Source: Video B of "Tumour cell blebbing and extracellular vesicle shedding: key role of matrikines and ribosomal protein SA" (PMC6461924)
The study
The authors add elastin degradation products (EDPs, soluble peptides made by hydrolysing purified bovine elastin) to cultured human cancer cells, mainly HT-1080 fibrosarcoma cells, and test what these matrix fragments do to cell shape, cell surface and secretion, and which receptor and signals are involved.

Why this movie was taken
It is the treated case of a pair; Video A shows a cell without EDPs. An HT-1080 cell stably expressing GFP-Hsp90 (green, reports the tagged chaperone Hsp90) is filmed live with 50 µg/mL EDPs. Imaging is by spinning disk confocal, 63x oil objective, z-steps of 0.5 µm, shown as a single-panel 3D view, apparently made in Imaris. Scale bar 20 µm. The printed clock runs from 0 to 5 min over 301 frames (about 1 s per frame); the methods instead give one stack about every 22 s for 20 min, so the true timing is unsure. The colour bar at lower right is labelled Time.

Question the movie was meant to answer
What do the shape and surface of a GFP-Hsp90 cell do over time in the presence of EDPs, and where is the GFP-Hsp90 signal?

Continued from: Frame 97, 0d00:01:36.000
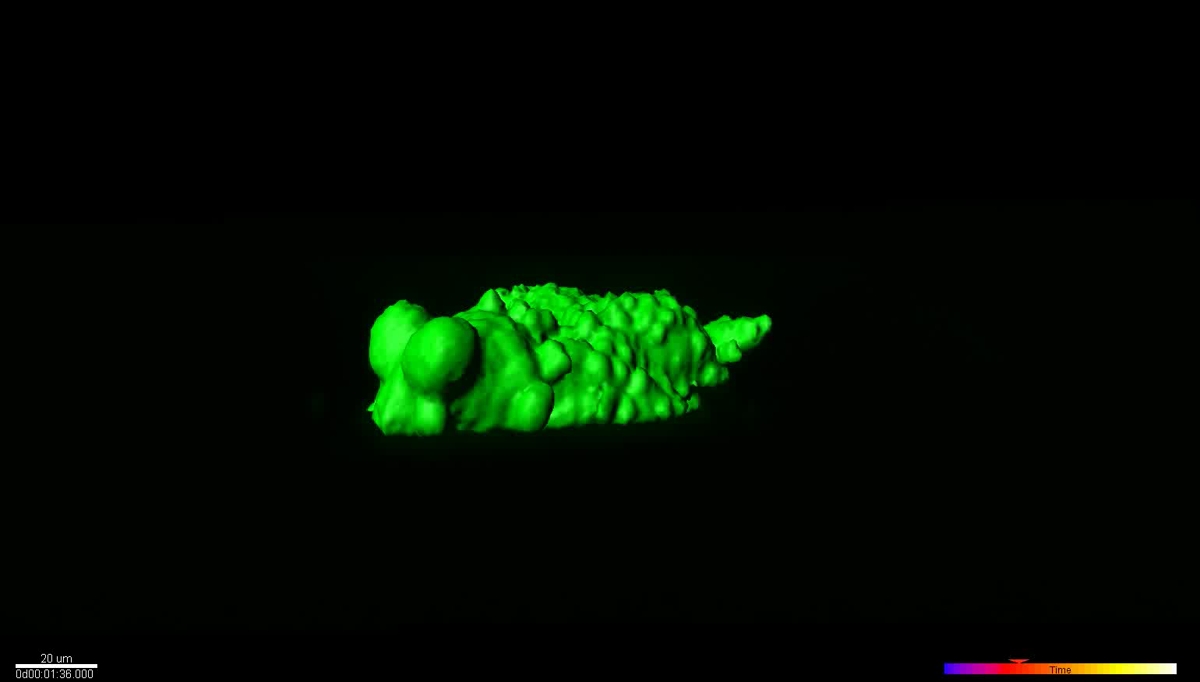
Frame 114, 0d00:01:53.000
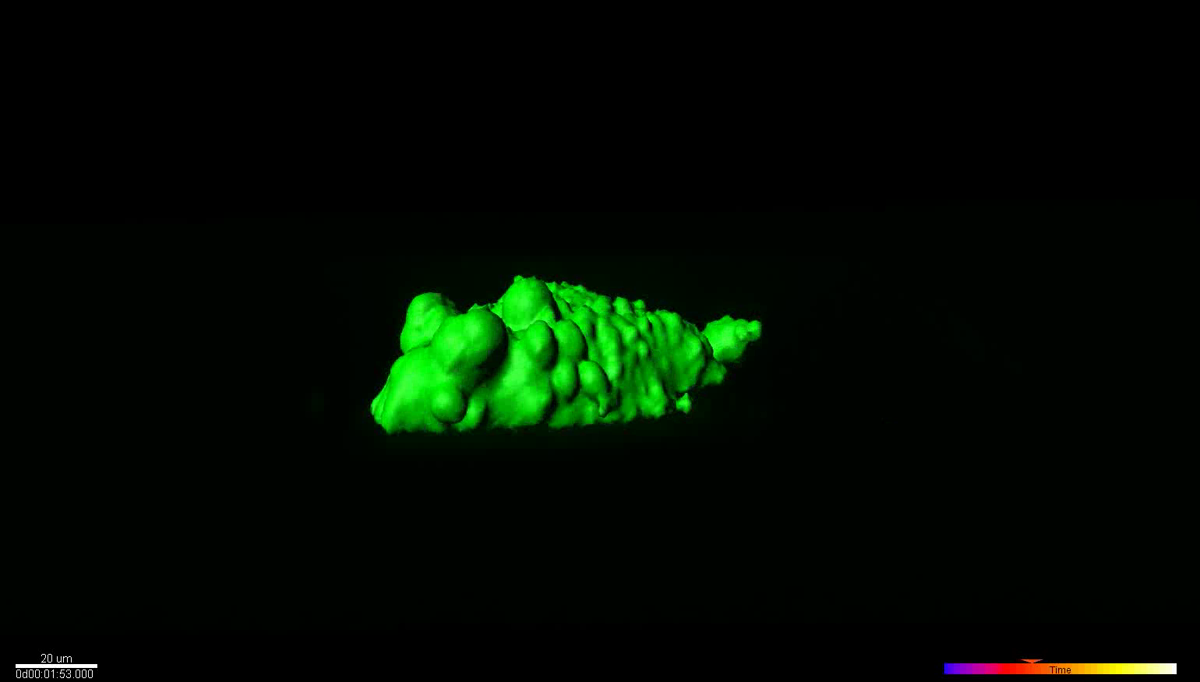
The cell is pulling its two outer tip blebs back toward the body, while pressure opens a large outlet on the ridge. Both blebs shift about 7 µm bodyward as the footing's outer edge stays put. The far one shrinks and the near one loses its round outline late, as the footing broadens into a smooth slope. A reassembled cortex is probably retracting them, with some cytosol spreading into the footing; the fixed edge fits, but does not prove, attachment.

The lobe beneath the near bleb becomes a distinct knob, and by clock 102 a smaller one fills the gap beside it. From about 107, rounded blebs multiply on the flank behind the slope. The ridge bleb, over 10 µm wide, is absent at 107 and stands nearly full-sized at 108, while the slope's low lobe flattens. The rear body tapers and the extension draws in by about 2 µm late on, suggesting forward cytosol flow.

GFP-Hsp90 fills each new bleb, with no clear shedding; one distant speck at clock 111 is gone in the neighbouring volumes.

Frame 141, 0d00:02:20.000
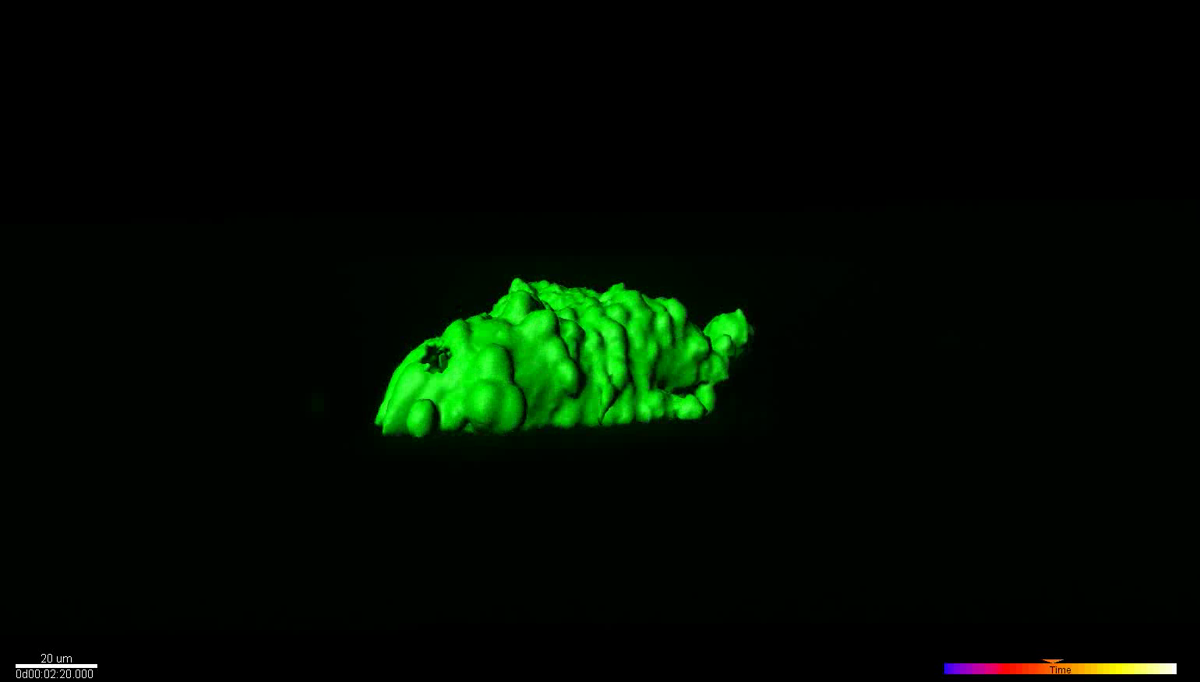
The cell completes retraction of its two outer tip blebs, while new bulges open lower down. The near bleb flattens into a shoulder by about clock 132 and the far one shrinks to a small cone, leaving a broad slope whose outer edge barely moves. A reassembled cortex is probably contracting them. Beneath, the small knob gives way by clock 127 to a multilobed bleb about 15 µm wide that persists, and a separate 7 µm bleb appears at the outer foot by 140, so pressure is probably finding weak cortex near the base.

The ridge bleb subsides within about 10 clock seconds, showing that retraction is not always slow. A rounded flank bleb enlarges by 123, then sinks back by 140. At the rear base, a thin process extends and thickens as the upper extension shortens slightly.

A pit in the tip slope widens to a ragged 6 µm gap. Locally low GFP-Hsp90 signal, perhaps from thinning or a vacuole, or a rendering gap seems likelier than rupture, because the surrounding signal persists. No clear release is visible.

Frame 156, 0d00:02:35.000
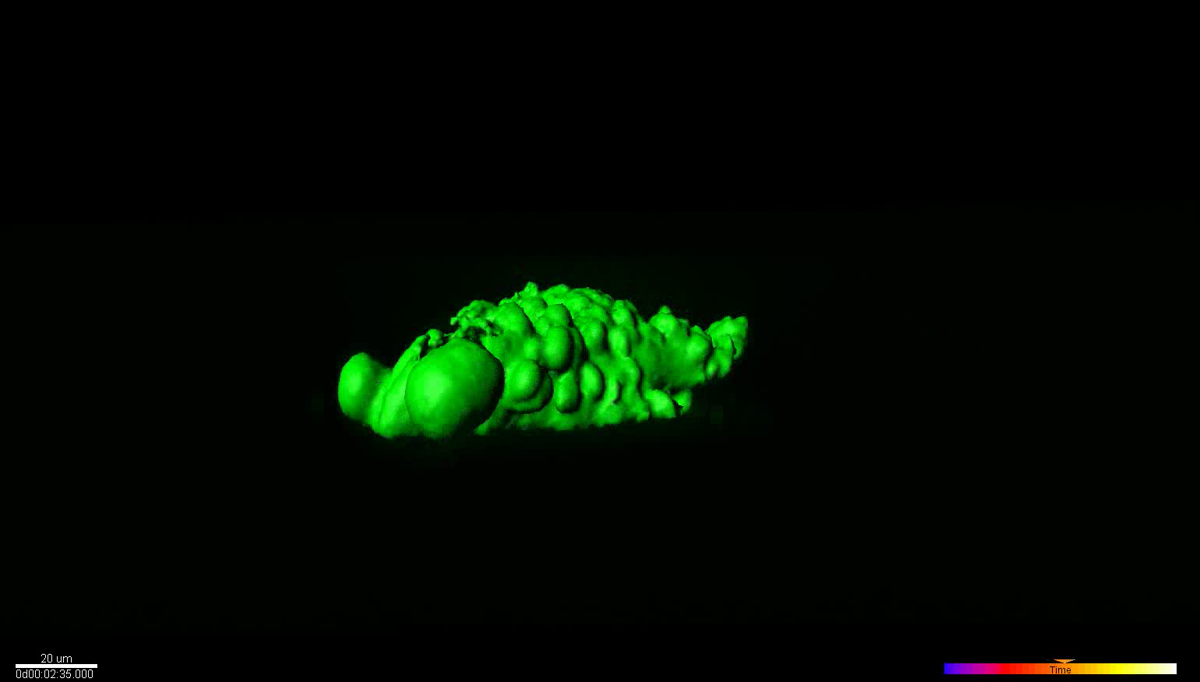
The cell fires its largest near-side bleb of this stretch from the outer foot, where the small bleb at clock 140 had marked weak cortex. The first change comes elsewhere: at clock 146 rounded blebs rise on the flank behind the tip. A smooth bulge about 16–18 µm across then stands at the foot at clock 148. It reaches roughly 23 µm by 150, then plateaus. A second bleb begins to show beyond the tip slope at 153 and is nearly full-sized at 154, pushing the cell edge out by about 9 µm. This again suggests pressure relief followed by nearby cortical failure, and the early flank blebs suggest that pressure was already rising across the cell.

The pit widens with the first foot bleb into a ragged gap over 15 µm long. That timing favours local cytosol drainage, or membrane thinning, dropping GFP-Hsp90 below what the rendering can show. Rupture remains less likely because the blebs stay inflated.

After 148, more flank ridges become rounded blebs, so cortical weakness is now widespread. The lower rear process draws in by about 5 µm, consistent with rear contraction. GFP-Hsp90 fills both large blebs, and nothing visibly detaches.

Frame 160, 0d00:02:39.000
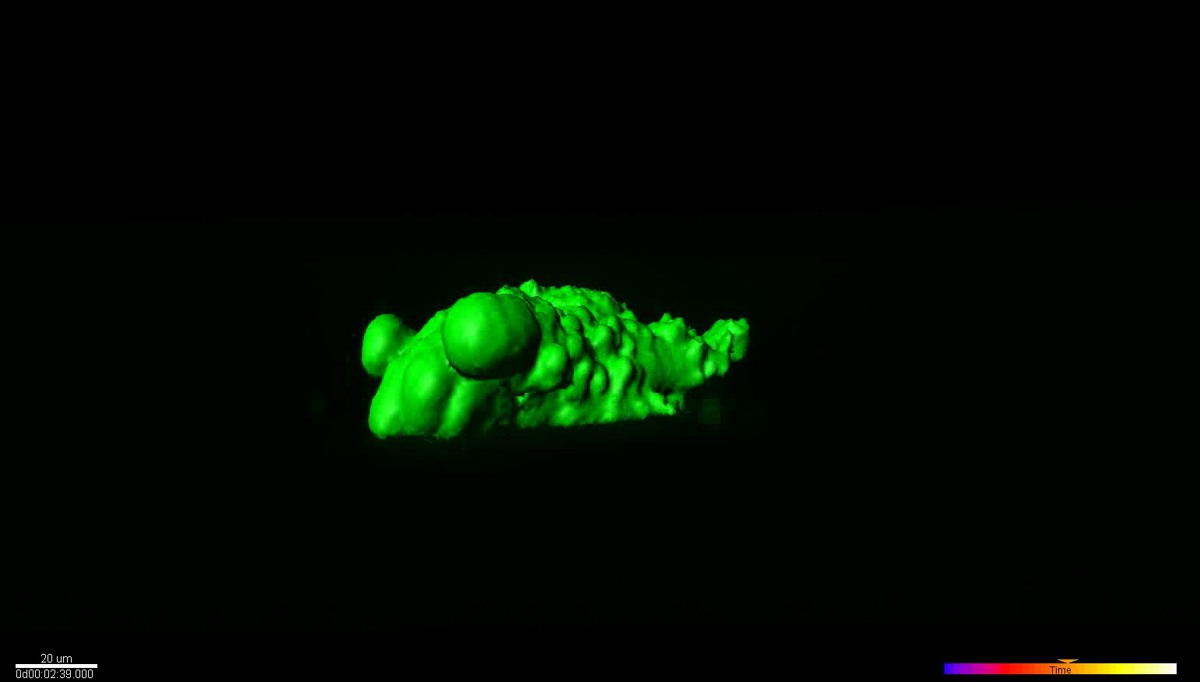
The cell carries its two large tip blebs upward and back toward the body together, rather than deflating them where they formed. Over four clock seconds the near bleb climbs about 13 µm and shifts about 9 µm bodyward, keeping nearly its full 23 µm width, while the far one rises about 10 µm. The rear extension and the base of the foot barely move, so a turning view explains this poorly. With the similar rides after clocks 67 and 83, it suggests cortex flowing rearward from the foot with blebs riding on it, as in other blebbing cells; lifting by swelling underneath is an alternative. Upright lobes emerge in the foot below, either newly filled or simply uncovered.

Along the flank, rounded blebs shrink back into small knobs, probably through cortical contraction or cytosol shifting toward the tip. The bleb now covers the old gap, so its closure is unproven; a new ragged, dim patch below could be thinning or shadow. GFP-Hsp90 still fills both large blebs, with no visible shedding.

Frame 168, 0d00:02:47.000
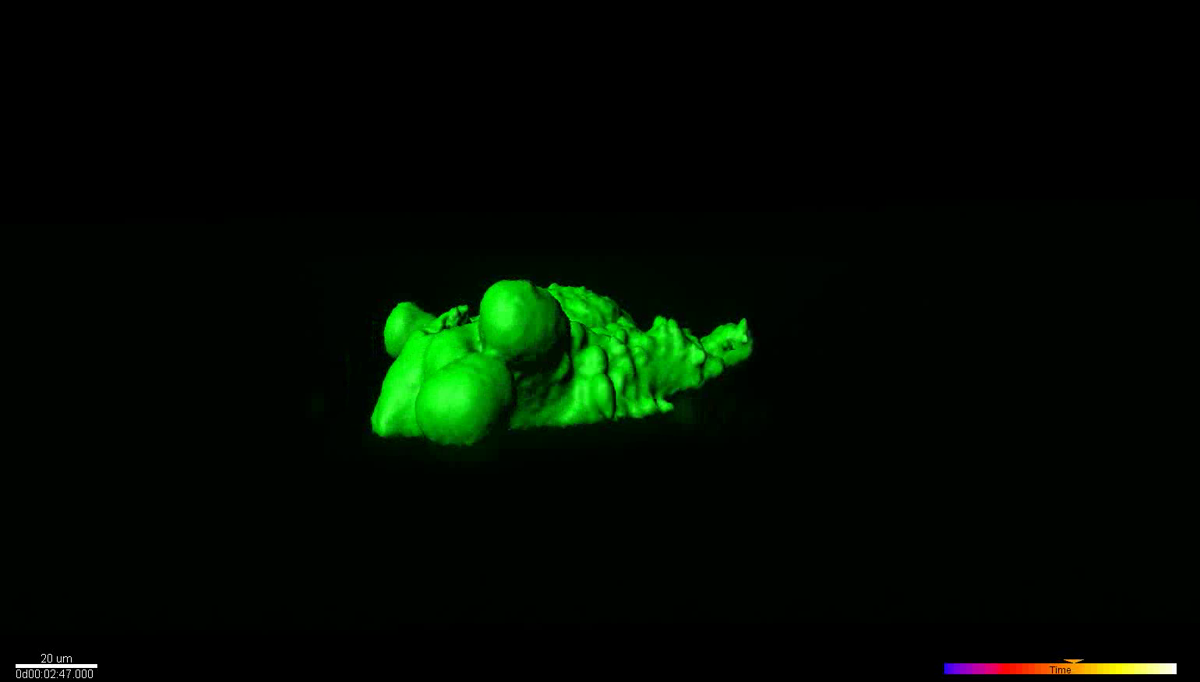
The cell opens another giant bleb at its foot while the previous pair is still inflated, so one site is being used repeatedly. A knob about 9 µm wide appears low on the foot at clock 162, reaches roughly 19 µm at 163 and 24 µm by 164, then plateaus. This jump shows real filling, not just uncovering, and suggests that cortex near the base fails again as older blebs move away. The older near bleb rides another 8 µm bodyward and about 4 µm upward, shrinking only slightly. The far bleb moves less, and the foot's outer edge and rear extension barely shift. Rearward cortical flow therefore still fits, though swelling from the foot could also push them.

Between the older blebs, a ragged crest comes into view. From above, in a companion view of the same recording (Video 2), it is the rim of an open gap, roughly 14 µm across, in the tip's upper surface. GFP-Hsp90 there is still below what the rendering shows while three large blebs are inflated, as local drainage, thinning or a vacuole would predict. Flank knobs merge into upright ridges, consistent with retraction as cytosol enters the tip. GFP-Hsp90 fills the new bleb from the outset; none visibly detaches.

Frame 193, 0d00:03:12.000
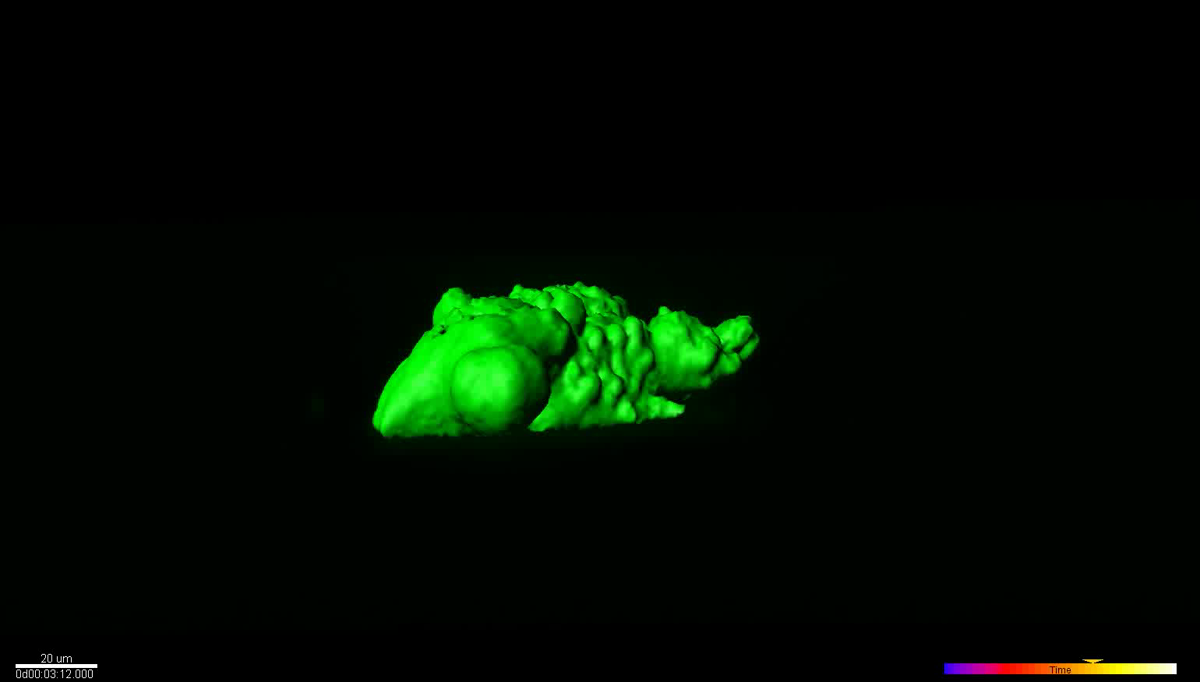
The cell spends this stretch taking back its older giant blebs. The near one shrinks steadily from about 22 µm, turns conical and merges into a shoulder by clock 192, probably through cortical contraction. The far one shrinks to a knob as it moves about 10 µm bodyward.

The foot bleb keeps its roughly 23 µm width while sliding about 8 µm bodyward at a nearly even pace, far more slowly than the earlier pair. The foot's outer edge stays fixed, and no new giant bleb replaces it there. Rearward cortical flow still fits, with swelling from the foot as the alternative.

Meanwhile the rear extension fattens at its base into a knobbly lobe about 16 µm wide. Some cytosol is probably being pushed rearward, so the forward flow I favoured earlier is not constant. A small flank bleb behind the foot bleb appears by 172 and subsides into ridges by 189.

The ragged crest lengthens until about clock 180–185, while the gap it borders is still open in the view from above. It then smooths over as the older blebs shrink, leaving small pits. Refilling alongside bleb retraction favours temporary loss of signal, through drainage or thinning, over rupture. GFP-Hsp90 stays in the retracting blebs, with no clear shedding.

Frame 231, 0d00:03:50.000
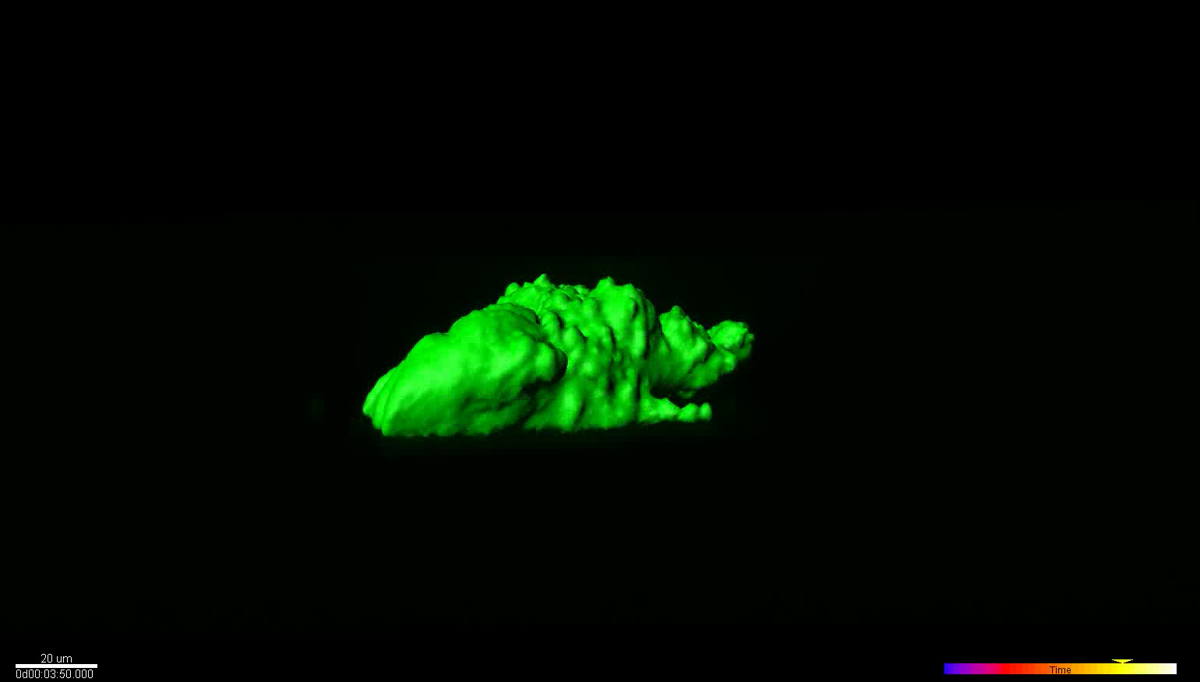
The cell retracts the last giant foot bleb, and no giant replacement appears, so the tip is in a calmer, contractile phase. The bleb keeps its roughly 23 µm width until about clock 205 while moving bodyward, but a shallow crease already marks its top by about 198 and deepens until it splits the bleb into two lobes. Its rear edge then stalls against the body, and it flattens into an overhanging ledge ending in a small knob by 230. Creasing before flattening again suggests a rebuilt cortex contracting unevenly. The region beneath becomes recessed rather than swollen, which favours rearward cortical flow over lifting from below.

A roughly 6 µm bleb appears in the gap behind it at 205 but is an upright ridge by 207, so nearby weakness is quickly contained. The near corner of the foot stays fixed, while its far side advances 2–3 µm and gains narrow folds, perhaps from contraction or small actin-driven protrusions.

Flank knobs merge into ridges, while the lower rear process fluctuates and ends longer and beaded. GFP-Hsp90 stays with the flattening bleb; no clear release is visible.

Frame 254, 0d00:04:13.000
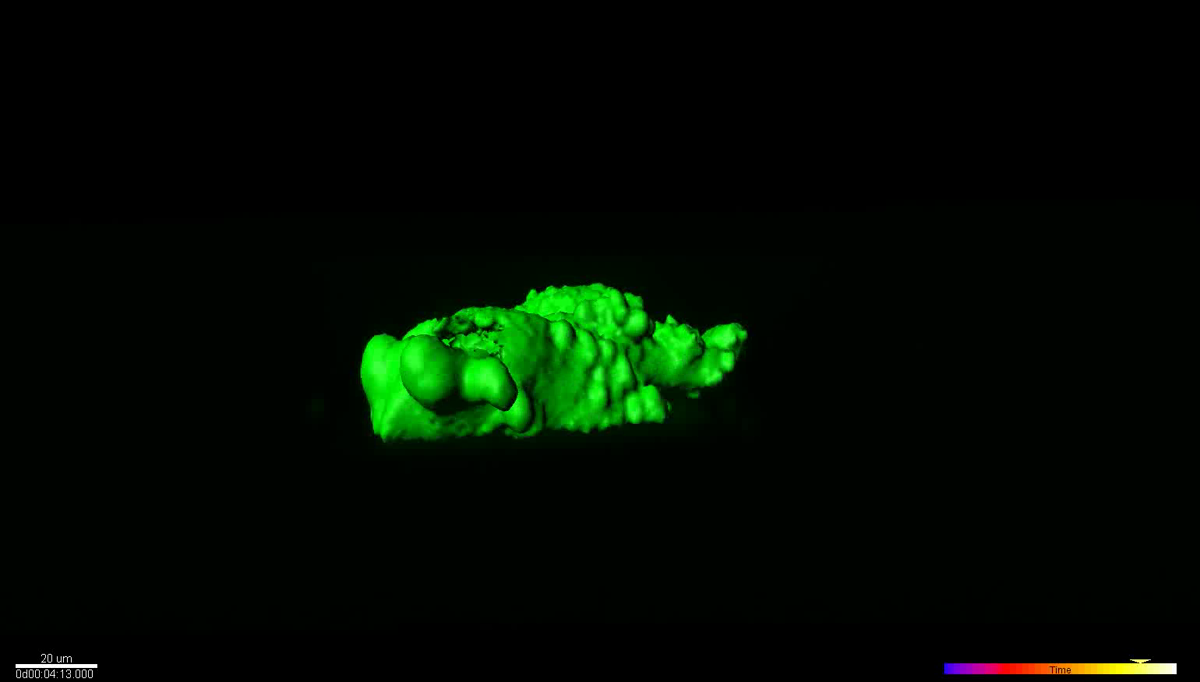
The cell ends its calm phase with a new burst of blebs at the foot, so cortical repair there was only temporary. A smooth bleb about 11 µm across stands at the foot by clock 234 and a narrower one beside it by 238. After a pause, a larger bleb opens on the outer side at 243 and grows to about 17 µm tall, and another swells the folded outer edge at 246. This sequence again fits pressure release followed by failure of neighbouring cortex. The central pair then rises about 8–10 µm and shifts about 5 µm bodyward, leaving a recess below, which supports rearward cortical flow.

Small pits in the tip slope break open in the same step as the larger bleb, at 243, and merge into a ragged gap 15–20 µm long as the outer blebs fill. The repeated coincidence favours cytosol drainage, with thinning dropping GFP-Hsp90 below display; sustained inflation argues against rupture.

Flank ridges round up again. The lower rear process shortens by about 10 µm, leaving a small GFP-Hsp90-positive speck nearby, either a retraction remnant joined by a thread too dim to see or a shed fragment.

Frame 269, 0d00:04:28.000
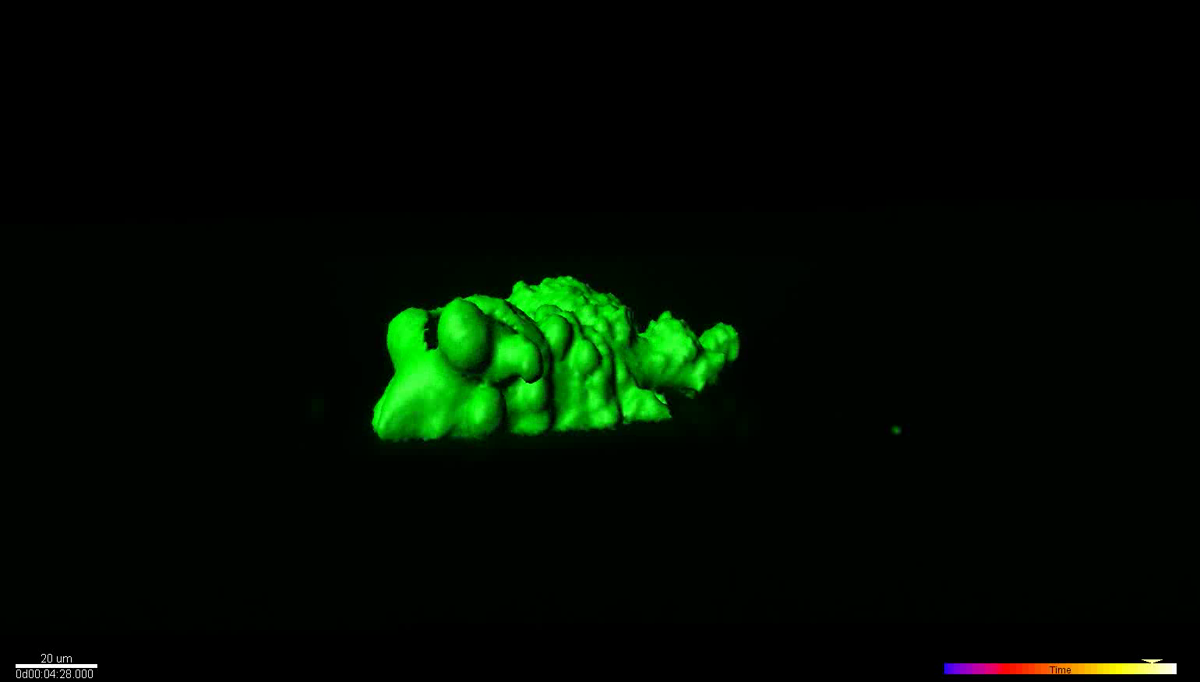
The cell repeats its foot cycle: the blebs from the last burst ride up and bodyward, and the cortex then fails again in the recess they leave. The central pair shifts about 7–9 µm bodyward and rises by a similar amount, the near one staying about 13 µm wide. The outer bleb follows while the foot's outer edge stays within about 2 µm. The ride starts before a new foot bleb, roughly 8 µm wide, appears at clock 260, so rearward cortical flow fits better than lifting by that bleb. The new bleb persists as a rounded lobe and begins to drift bodyward itself, while the footing on its outer side fills into a smooth slope.

The ragged tip gap narrows and fills by about 266, again favouring temporary thinning over rupture. From about 264 a separate, smaller gap opens between the outer and near blebs, perhaps a stretched, thinned bridge. Along the flank, small knobs merge into upright columns, and a rounded bleb rises near their top by 268.

GFP-Hsp90 stays in the moving blebs. An isolated speck about 40 µm from the cell appears only at 268; its origin cannot be traced, so it does not show release.

